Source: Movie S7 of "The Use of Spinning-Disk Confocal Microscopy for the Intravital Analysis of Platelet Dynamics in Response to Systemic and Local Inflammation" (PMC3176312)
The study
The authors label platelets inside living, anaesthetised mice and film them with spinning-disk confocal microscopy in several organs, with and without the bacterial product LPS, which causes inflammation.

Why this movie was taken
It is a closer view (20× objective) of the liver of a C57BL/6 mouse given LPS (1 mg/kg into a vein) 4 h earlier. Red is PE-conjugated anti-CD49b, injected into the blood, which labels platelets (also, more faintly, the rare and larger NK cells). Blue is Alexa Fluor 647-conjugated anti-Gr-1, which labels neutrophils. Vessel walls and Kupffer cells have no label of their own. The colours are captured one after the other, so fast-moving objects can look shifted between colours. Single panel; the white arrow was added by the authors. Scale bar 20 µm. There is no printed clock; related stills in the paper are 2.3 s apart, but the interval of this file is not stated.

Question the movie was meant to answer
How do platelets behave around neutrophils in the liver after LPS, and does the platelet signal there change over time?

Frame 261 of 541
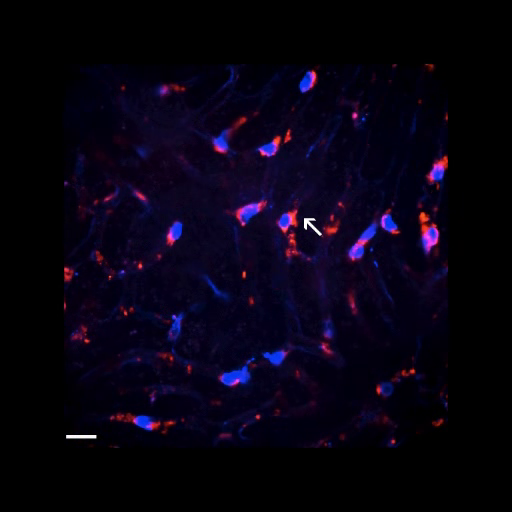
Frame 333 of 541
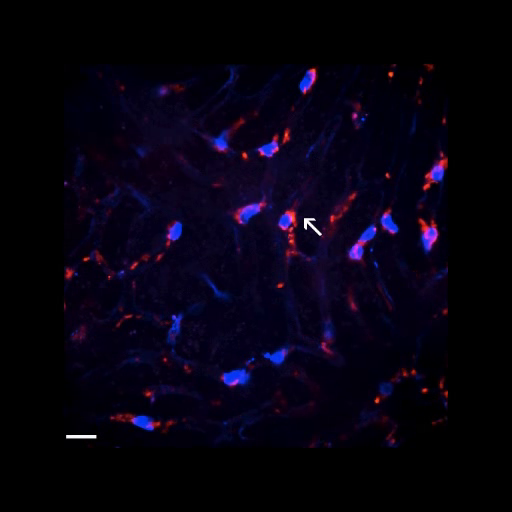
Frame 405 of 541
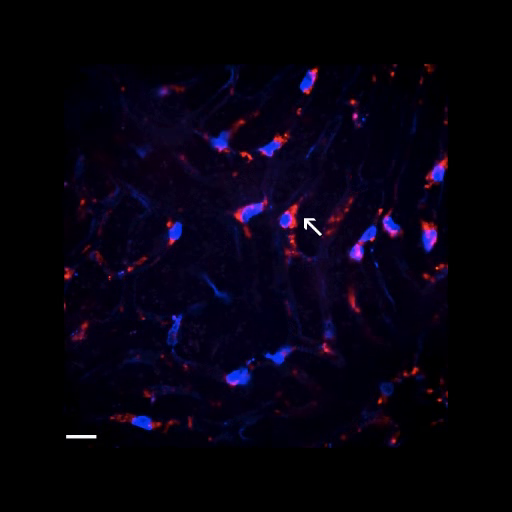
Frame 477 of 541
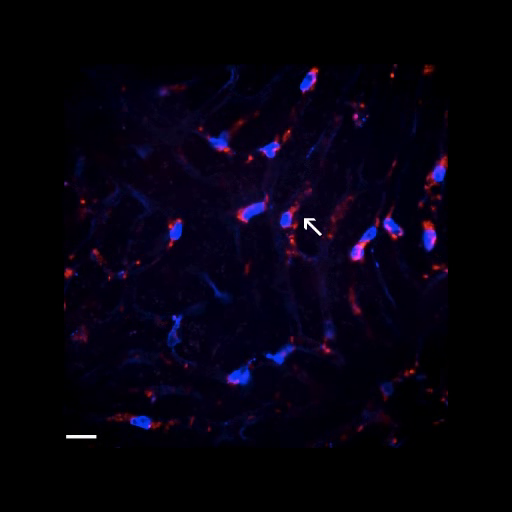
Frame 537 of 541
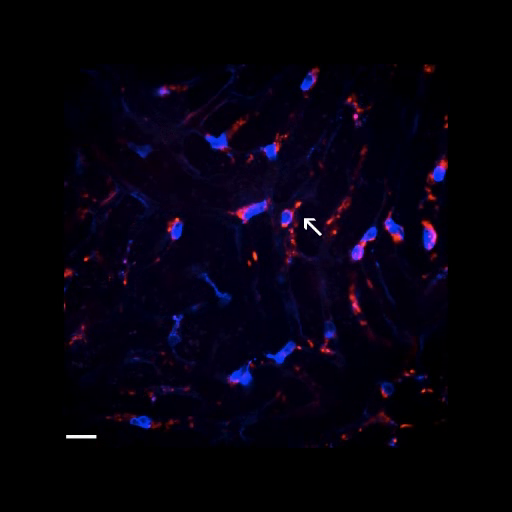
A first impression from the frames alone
A neutrophil-free platelet deposit forms from a few beads, compacts, then stretches along the vessel. Seen: a few separate beads early on, a brighter compact cluster by about 230-261, stretching from 276-291, a granular strand by 383-405, and resolved beads in the same track at 521-537. The growth runs against falling overall CD49b signal. Inference: one site goes through nucleation, growth and shear extension or spreading over a wall cell, so it may be a platelet deposit formed without a neutrophil. The anchor could be endothelium, a Kupffer cell, von Willebrand factor or DNA. A neutrophil just out of plane is not excluded.

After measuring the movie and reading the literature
A platelet clump grows, then slips downstream
In one inflamed mouse liver, one clump of platelets with no neutrophil visible in the imaged plane built up, then shifted about 6-9 µm along its small vessel and stayed as a beaded strand; what held it there was not labelled.

What held this platelet deposit cannot be determined here: vessel wall and Kupffer cells carry no label and only one plane was filmed. 'Formed without a neutrophil' means only that none is visible in that plane. The rest concerns one site in one mouse.

The deposit is real. A diffuse smudge and a fixed bead are present at frame 1, and a compact cluster builds from about frame 104, earlier than the first reader noted; 'nucleation' is therefore not shown. Summed red rises from 19,500 to 44,000 by frame 308 while red elsewhere falls to 0.62. Bleaching cannot do that. The site is above the 95th percentile of bright boxes, but other places also grew.

The described stretching is mainly an abrupt shift. The file repeats each image about six times. Between images 266 and 278 the deposit moves: aligning before to after needs about 9 µm along the vessel (correlation 0.77 against 0.32 unshifted), whereas neighbouring quiet intervals align best at zero (0.96, 0.92). The centroid shift is about 6 µm. The lower part halves as the upper part gains. New material also arrived just before, so this is not pure sliding, and an earlier, contaminated version of the test was inconclusive. Focus was steady then. Flow is a likely cause but untested. The late 'resolved beads' coincide with sharpening of the whole movie from about frame 494 and are at least partly focus.

No blue halo appears at the site. The likeliest anchor is a Kupffer cell. In Movie S11 platelets line such cells, and beads touching Kupffer label alone exceed chance in 3 of 3 epochs (22 of 71, 30 of 85, 22 of 69), while those touching neutrophils alone do not. Against this, the largest excess is where both cells meet, the first-epoch excess is slight, and the chance model is generous. The paper's depletion and binding counts favour Kupffer cells. Bare wall or a neutrophil out of plane remain possible, about 20% each.

Gr-1-free deposits occurred in 3 of 3 other movies, smaller in the control. A shift this large at a Gr-1-free place was 1 of 12 candidates here, 0 of 5 in control and 3 of 134 unverified in S5: too few to claim a general behaviour.

The paper already says aggregates expand and slough off and that platelets bind Kupffer cells and bare sinusoid; this deposit sits unmarked in Fig 2E. PMC7918512 reports aggregates independent of both cell types. What remains is one example of a clump shifting and staying put.

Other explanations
1. Sinusoid wall, with or without von Willebrand factor: about 20%. For: paper counts platelets on sinusoid free of both cells (Fig 4C); 9 of 71, 19 of 85, 17 of 69 beads in S11 touched neither label. Against: few, and large aggregates nearly vanish without Kupffer cells.
2. Neutrophil out of plane, or an aggregate shed from an upstream neutrophil and caught here: about 20%. For: single plane, diffuse part present from frame 1, new material arriving at frame 272, and the authors show an aggregate tearing off in this field. Against: no blue halo, fixed site through the growth.
3. Focus change alone, below 5% for the growth and shift: sharpness and frame correlation are steady then and registration needs an in-plane shift. A local depth change of the clump is not excluded. Focus is likely for frames from about 494.
4. NK cell, below 3%: Fig S2 shows a faint smooth ring larger than platelets. A brief ring-like shape at 296-308 resembles it, but is granular and soon breaks into beads.
5. DNA or fibrin strand: cannot tell.

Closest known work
PMC3176312 (source, opened): nearest. Same: LPS liver, expanding and shedding aggregates, platelets on Kupffer cells and bare sinusoid. Differs: no time course of a neutrophil-free deposit. Left as new: one timed example of a clump shifting and staying.
PMC7918512 (opened, passages): endotoxaemic mouse liver; aggregates independent of both neutrophils and Kupffer cells formed in high-fat-diet mice. Same: neutrophil-free aggregates. Differs: diet model, no shift described in the passages read.
PMC1550823 (opened, passages): rat caecal ligation; platelet sticking in sinusoids at 1 h, leukocytes at 5 h. Same: adhesion before leukocytes. Differs: counts only.
PMC4972575, tried from memory as the Kupffer-cell platelet paper, could not be opened.

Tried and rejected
Whole-field drift or focus for growth and shift (rejected). Focus for the final beads (accepted in part). Gradual extension (rejected). Unique growth (rejected). Hidden blue signal (none found in plane). First kymograph totals included the arrow tip and were replaced. First registration box was contaminated and inconclusive, redone with a deposit mask. S5 Gr-1-free counts depend on a fixed display threshold and coarse sampling; dimming blue makes late S7 Gr-1-free counts less safe. The event detector scores any paired loss and gain, including unrelated platelets. The difference row in the a check figure was plotted at the wrong crop and not used.

